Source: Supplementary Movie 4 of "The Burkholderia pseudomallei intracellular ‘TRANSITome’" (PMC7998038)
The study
The authors profile gene expression of single Burkholderia pseudomallei bacteria during infection of host cells, then delete genes of unknown function and examine how the mutants behave in cultured cells and mice.

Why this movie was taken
It is one of a set filming live bacteria together with RAW264.7 mouse macrophages; companion movies show wild-type bacteria and another mutant. Here the bacteria are a B. pseudomallei 1026b mutant lacking BPSL0097, a gene annotated as hypothetical whose product has a predicted signal sequence. Bright-field time-lapse, no fluorescent marker. The two panels are the same video: left untraced, right with individual bacteria traced in ImageJ as they encounter host cells, so any coloured lines are added tracks. The general methods give infection at 10 bacteria per cell, 37 °C, 5% CO2 and one frame every 5 min for 24 h, but the interval is not stated for this movie and may be much shorter. 300 frames; no clock or scale bar is visible in the first and last frames.

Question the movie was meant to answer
How do bacteria lacking BPSL0097 move and behave around host cells and when they meet them?

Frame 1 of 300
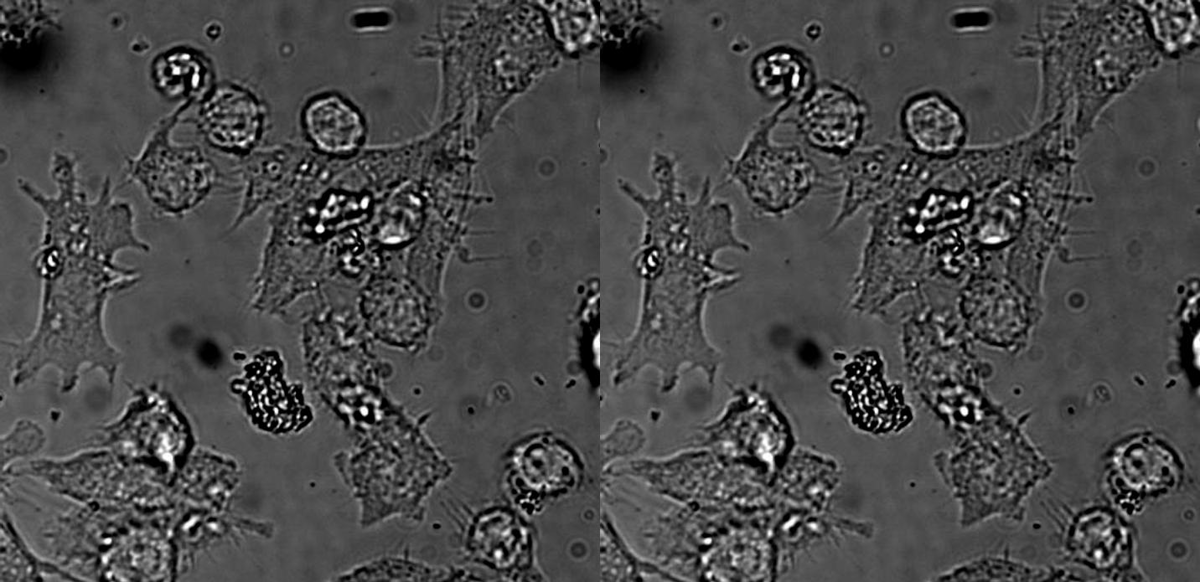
RAW264.7 macrophages and flagellated *Burkholderia pseudomallei* share this dish, and the first step of infection is physical: a swimming rod must reach a host cell, then stay attached, be engulfed or leave. In wild-type infections, internalised bacteria use a type III secretion system to escape the phagosome, polymerise host actin through BimA to move, and spread by fusing neighbouring cells with a type VI system. This movie probes the earlier encounter in bacteria lacking BPSL0097, whose predicted signal sequence suggests an exported product, perhaps one acting at the envelope or surface.

The macrophages look largely intact and adherent. Several are flattened with angular edges, and some extend thin filopodia or retraction fibres into the medium; others are round, so either loosely attached, dividing or stressed. The central cells overlap closely, but bright field alone cannot show whether any have fused. Short, dark rods of bacterial size lie in the open space beside this group, and a few small dark bodies sit at cell margins. A dense granular clump between macrophages is probably aggregated bacteria, possibly on a dead cell's remains. No tracks are drawn yet, and one frame cannot separate swimming from drifting, or attached from internalised bacteria.

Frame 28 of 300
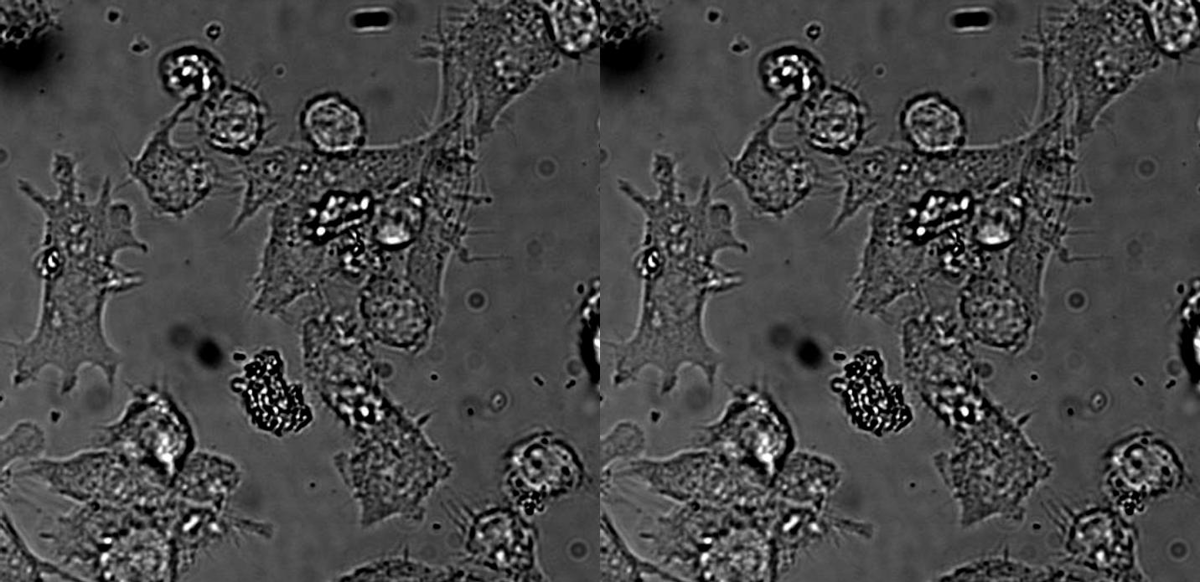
The macrophages are only making small local adjustments, and no bacterial encounter has been traced yet. On the isolated spread cell, a side lobe facing open medium narrows slightly and its upper edge darkens, probably lamellipodial ruffling driven by actin turnover. The granular round macrophage in the upper group shifts a little toward its round neighbour while its bright contents rearrange, so it is probably loosely anchored and rocking or rolling.

Nearly all other outlines and filopodia hold their positions. RAW264.7 cells would normally remodel far more over two hours, so 27 steps at 5 min each seems unlikely. Seconds per frame fits better, which is also the scale needed to follow swimming.

Several rods in the open space stay put, suggesting bacteria stuck to the substrate or non-motile. The dense clump keeps its shape, with no visible dispersal. Stationary rods alone don't show a motility defect in the mutant, because fast swimmers could pass between sampled frames.

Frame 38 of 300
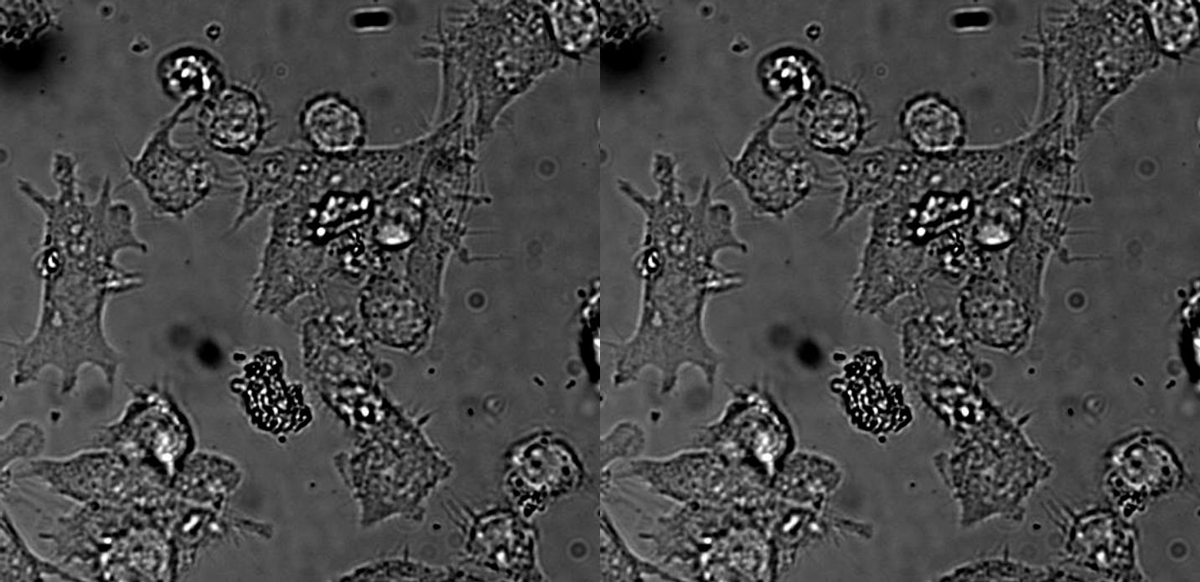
The macrophages hold their positions and shapes, while their interiors and edges stay active. In the rounded macrophage with dark grains clustered against its lower margin, the vesicles and dark inclusions shift and a few grains become clearer along one side. This is probably organelle transport and slight rocking of a loosely spread cell. The cluster stays at the cell margin, so it may be bound bacteria or debris, but there is no clear engulfment. The bright contents of the round macrophage in the upper group also keep shifting.

The isolated rods in open medium hold both position and angle, which favours attachment to the dish over free suspension, where Brownian rotation would turn them. A small dark body of bacterial size touches the lower edge of the large clump at first, then stands just clear of it by frame 32 and stays there to 38, tilting but not leaving. That suggests a bacterium held loosely to the clump rather than one passing by. With no encounter traced yet, the mutant's swimming remains untested.

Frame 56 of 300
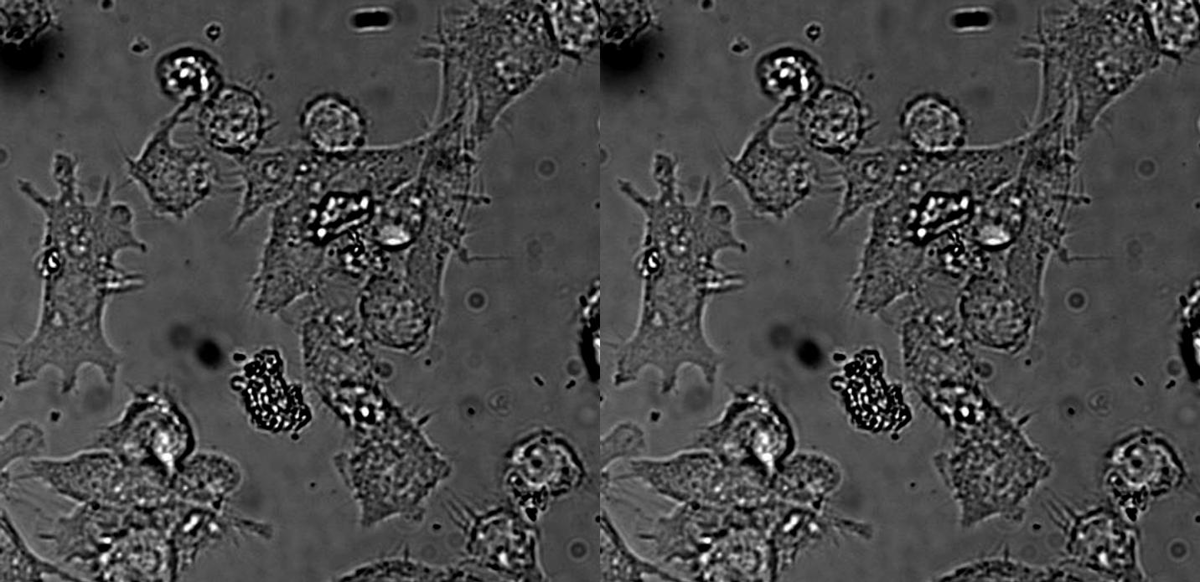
The macrophages remain settled, with only local activity at their edges and inside. The side lobe of the isolated spread cell keeps reshaping slightly, consistent with continued actin turnover, and the dark grains under the rounded macrophage shift along its lower margin without clearly entering it. Surface-held bacteria or debris riding on a moving cell edge would both look like this.

Just outside the round cell at the lower end of the central group, a small dark body changes position and apparent orientation and isn't distinct in every frame. It could be a loosely tethered or suspended bacterium tilting through focus, but directed swimming can't be shown. By contrast, the paired rods in open medium and the large clump barely move.

No encounter has been traced yet, so stable macrophages and stationary rods still say little about how losing BPSL0097 affects motility or attachment.

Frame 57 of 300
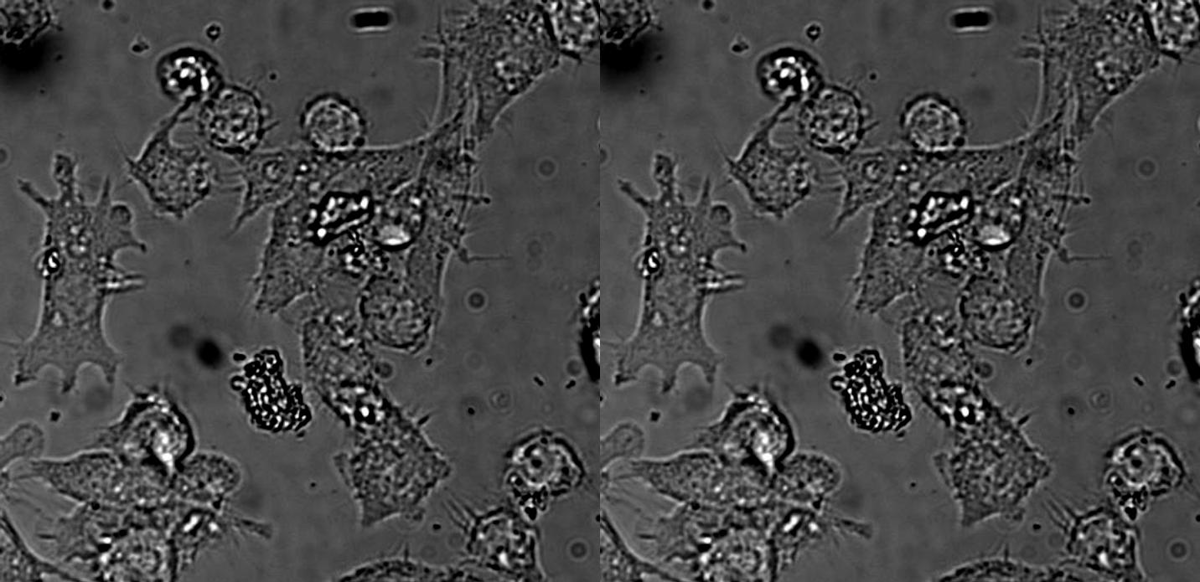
Neither the macrophages nor the bacteria visibly changed in this single step, and no encounter is traced. On the isolated spread macrophage, the slender protrusions, side lobe and internal vesicles all keep their positions, as do the thin fibres of the neighbouring cell. In macrophages generally, filopodia and vesicles shift noticeably within minutes, so this near-complete match supports a frame interval much shorter than 5 min, probably seconds or less.

The rods in open medium and those at the edge of the large clump also stay in place. A free swimmer would normally cover many body lengths in a few seconds, so these bacteria are probably stuck to the dish or to each other. That describes only the settled bacteria and can't be assigned to the loss of BPSL0097.

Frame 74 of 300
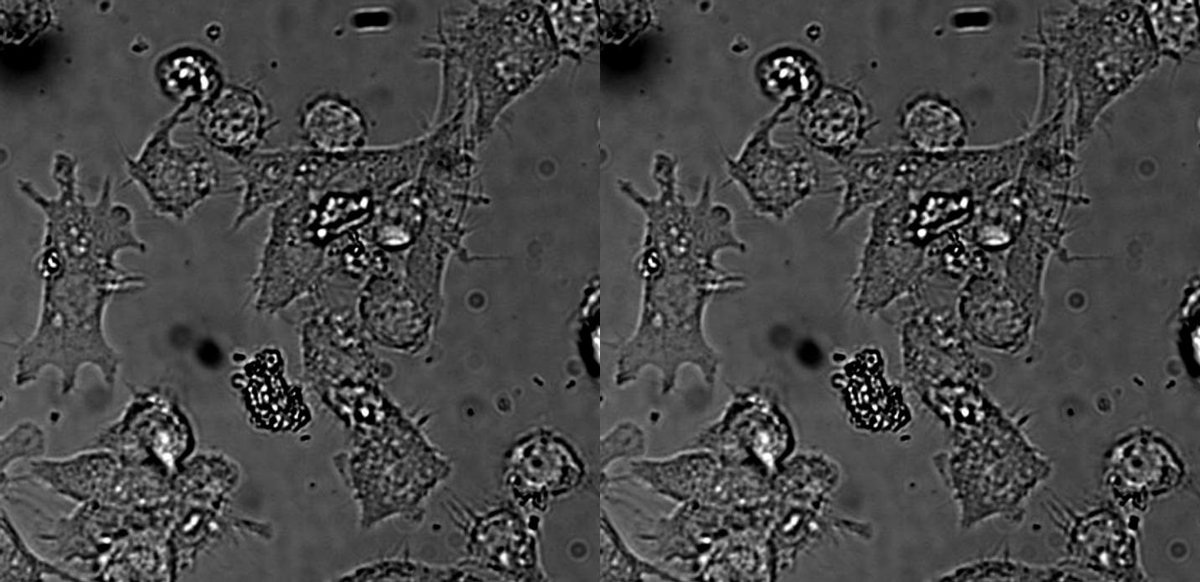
The probable bacterium beside the large clump stays loosely held there while it turns. It is already just off the clump's lower edge at the start, creeps along that edge toward the clump's corner, and keeps within about its own length of the clump to frame 74 as its angle changes repeatedly. Staying close while turning and sliding suggests a flexible tether or sticky contact, and it shows no free run.

In open medium above the rounded macrophage with the dark grains, a faint short rod comes into focus beside the irregular body from about frame 70 and points different ways in successive frames, appearing almost end-on at 74. It is probably a suspended or loosely held bacterium near the focal plane.

Beneath that rounded macrophage, the lowest dark grain moves gradually away from the cell margin toward the neighbouring macrophage. It may be carried on a thin membrane process or pulled between the two cells. This slow displacement doesn't look like free swimming, and it argues against engulfment of that grain so far.

The small body beside the central round cell wobbles but keeps its place, supporting a tether, and the paired rods remain fixed. No encounter has been traced yet.

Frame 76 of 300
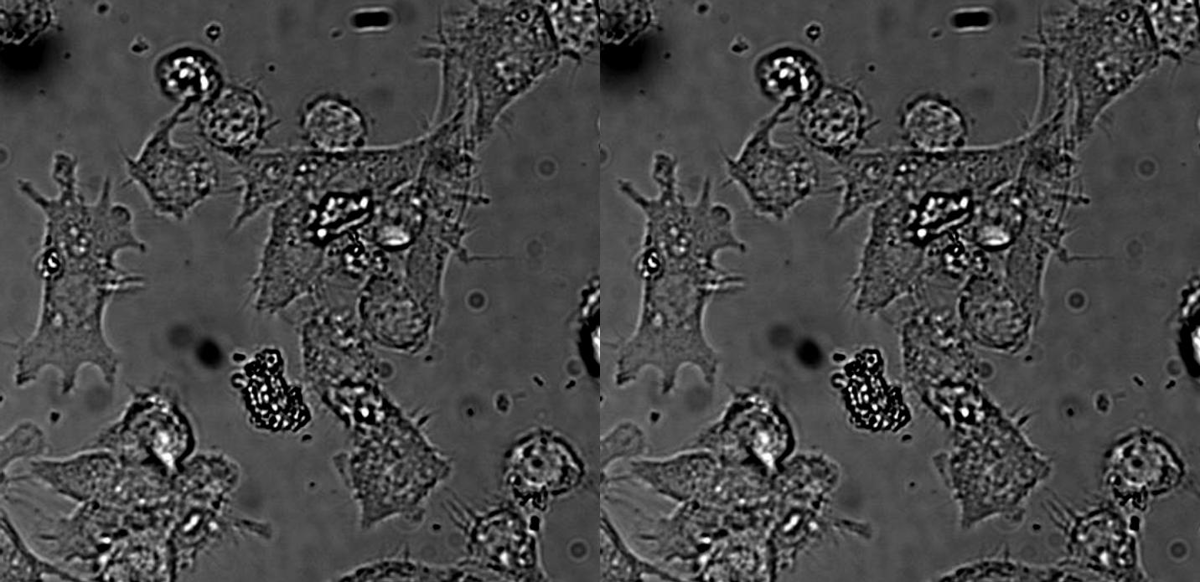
The faint rod in open medium above the rounded macrophage with the dark grains keeps turning beside the irregular body, with no directed run. It is nearly end-on at frame 74, then lies as a short streak at 75 and 76, always within about its own length of the irregular body. Rotation without travel fits a suspended cell turning by Brownian motion or one held by a loose contact, rather than a swimmer arriving. The irregular body beside it also looks somewhat darker and sharper, probably from tilting or a slight change in height.

The paired rods keep their positions and angles, so they remain probably surface-attached. The macrophages, including the isolated spread cell with its fine protrusions, do not visibly respond. The turning rod isn't touching a host cell and no track is drawn, so this doesn't yet test whether losing BPSL0097 changes an encounter.

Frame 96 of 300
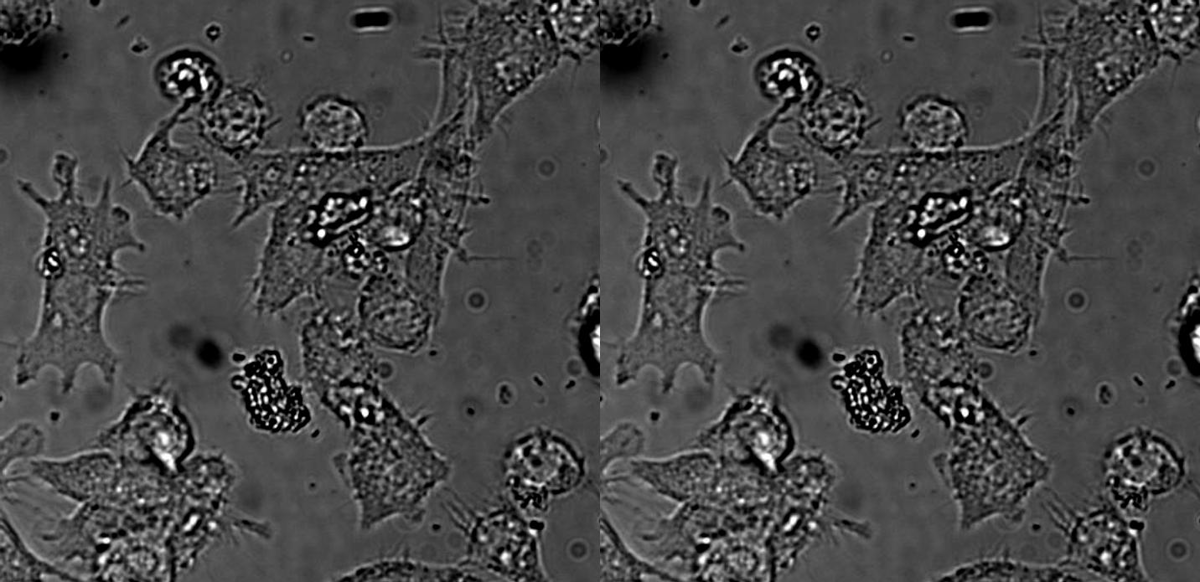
A clearly swimming bacterium appears at the end of this interval, the first in the movie. A slim rod enters from the edge of the field near the granular round macrophage at frame 94 and by 96 has moved inward, lengthwise, by nearly its own body length per frame. No other loose body travels that way, so flagellar thrust explains it better than drift. It is untraced and has touched no host cell.

The other bodies in the medium shift only slowly. The one beside the large clump swings and moves about one cell length around the clump's lower corner, still close to it, as a tethered bacterium would. The faint rod beside the irregular body separates from it, then blurs into a weak ring by about frame 90, probably changing height. The irregular body turns and creeps a short way toward the paired rods, which stay put. Above the upper macrophages, another short rod drifts slowly while changing angle.

The displaced grain under the rounded macrophage turns from upright to flatter against the neighbouring macrophage's edge. It is probably being pivoted between two adhesive surfaces, with no visible engulfment.

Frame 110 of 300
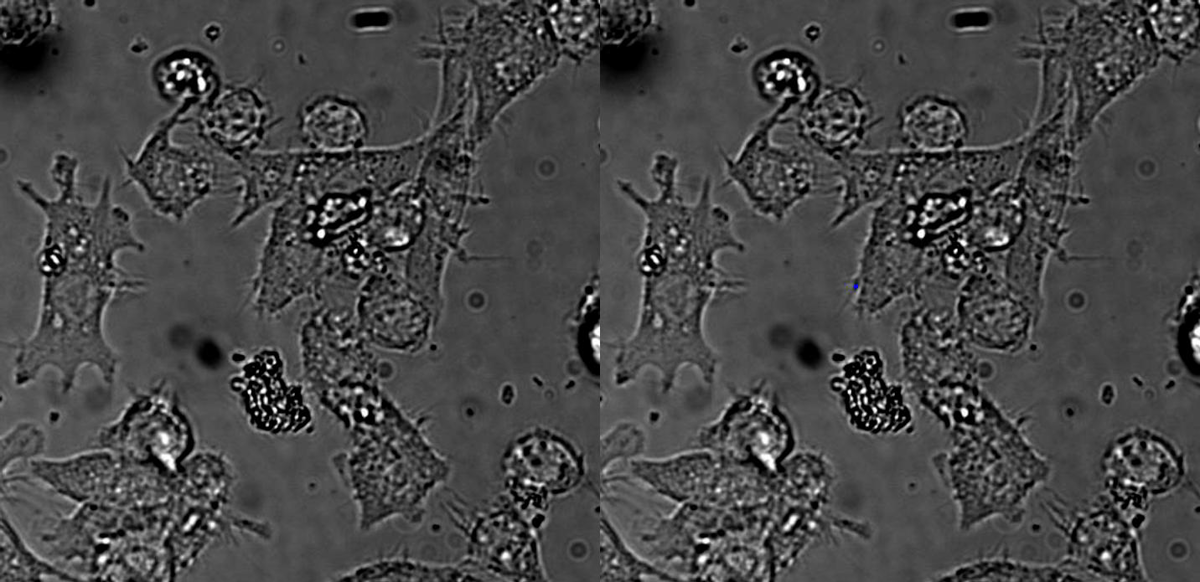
Bacteria lacking BPSL0097 are now both swimming and meeting cells. The untraced rod that came in beside the granular round macrophage runs on along a gently curving path, at roughly a body length per frame, passes that cell without touching it and slows near frame 102 beside the dark aggregate at the field's corner, where it is lost in shadow. So the mutant can swim.

The first traced encounter is just beginning: a bacterium has been marked, from frame 109, at the outer edge of the spread macrophage on the clump-facing side of the central group. By frame 110 the mark is still a single point, so it fixes a starting place but gives no speed or direction. The rod is hard to separate from the cell's thin edge and fibres, and no approach is visible. It may have swum in unseen over or under the cell, come into focus, or already been touching it. The macrophage edge shows no clear ruffling or cup around it, so there is no sign yet of uptake.

The body beside the large clump returns to the clump's edge and is nearly merged with it by frame 110, which favours a flexible tether or sticky contact. The paired rods stay fixed, as expected for bacteria stuck to the dish.

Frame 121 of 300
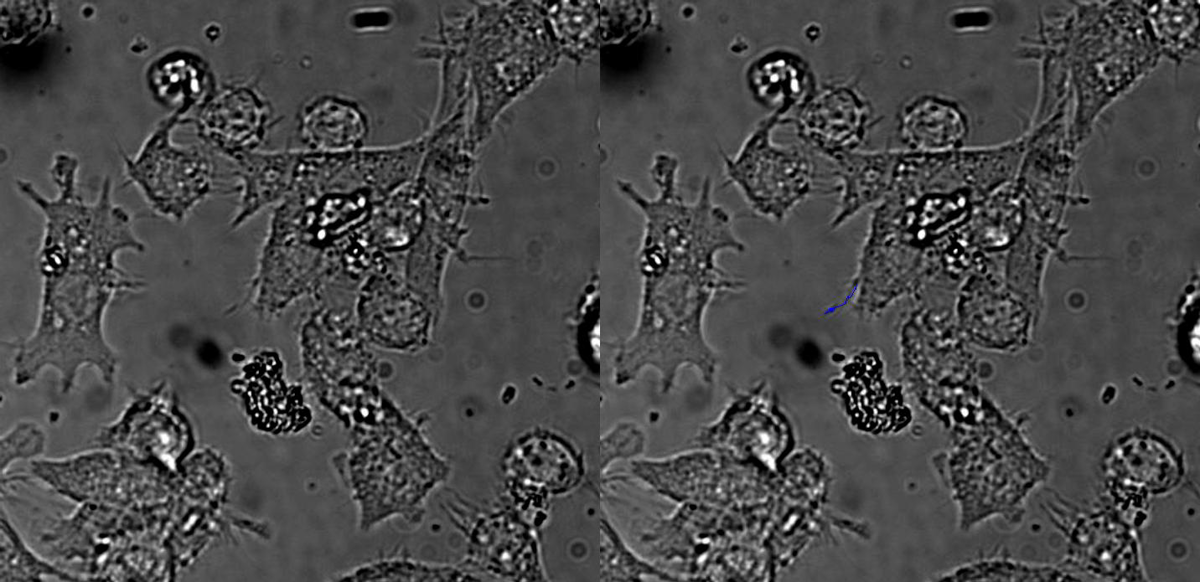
The first traced bacterium swings out from the macrophage and then turns back, with no sign of uptake. From its starting point it creeps down along the cell's thin edge through frame 117, then covers about as much ground in the next two frames, turning out into open medium. A slim dark rod is visible clear of the margin from frame 118, reaches its farthest point at 120, and by 121 has stepped back along its path toward the cell.

A slow creep, a quick departure and an abrupt reversal suggest weak contact with the membrane or its fine fibres, followed by release and a flagellar reversal. An elastic tether pulling the cell back, or diffusion, could also cover this short distance. The macrophage edge shows no ruffle or cup responding to it. One brief contact can't show that losing BPSL0097 weakens adhesion.

The body beside the large clump changes from a dark spot to a pale ring, so it has probably moved out of focus, consistent with flexing on a tether.

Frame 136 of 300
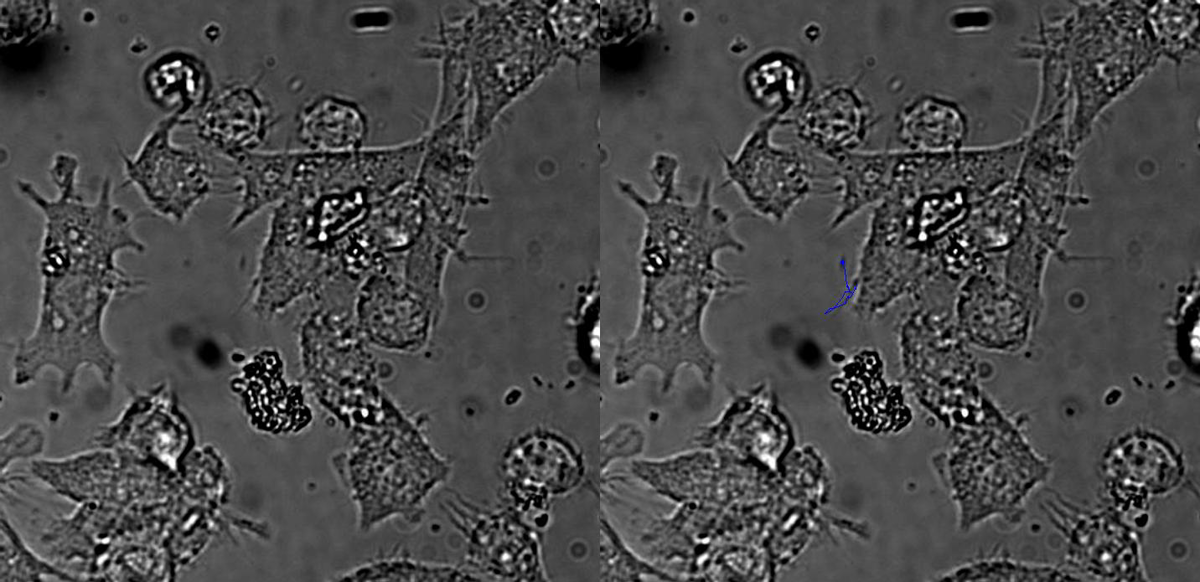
The traced bacterium lacking BPSL0097 returns to the same macrophage, lingers, then moves off in a new direction. It comes back nearly along its outward path, about halfway by frame 123 and close to the margin by 126. It then barely advances until 133, before moving up beside the cell to frame 136, where it sits in medium just clear of the edge.

Out-and-back travel with a pause fits flagellar swimming with a reversal, interrupted by weak contact with the membrane or its fine fibres. An elastic tether could pull it back, but would have to loosen to allow the final move. The macrophage shows no ruffle or cup, so repeated contact hasn't led to visible uptake.

A second, untraced bacterium meets the isolated spread macrophage. It comes in from the field's edge at frame 121, crosses the cell's broad base as a blurred spot, so at a different height from the focal plane, turns back at the far side by 127, and sharpens into a dark body on the near flank by 135. It too passes over or under a host cell without staying.

The irregular body near the paired rods turns flatter without travelling far, as a loosely held or drifting body would.

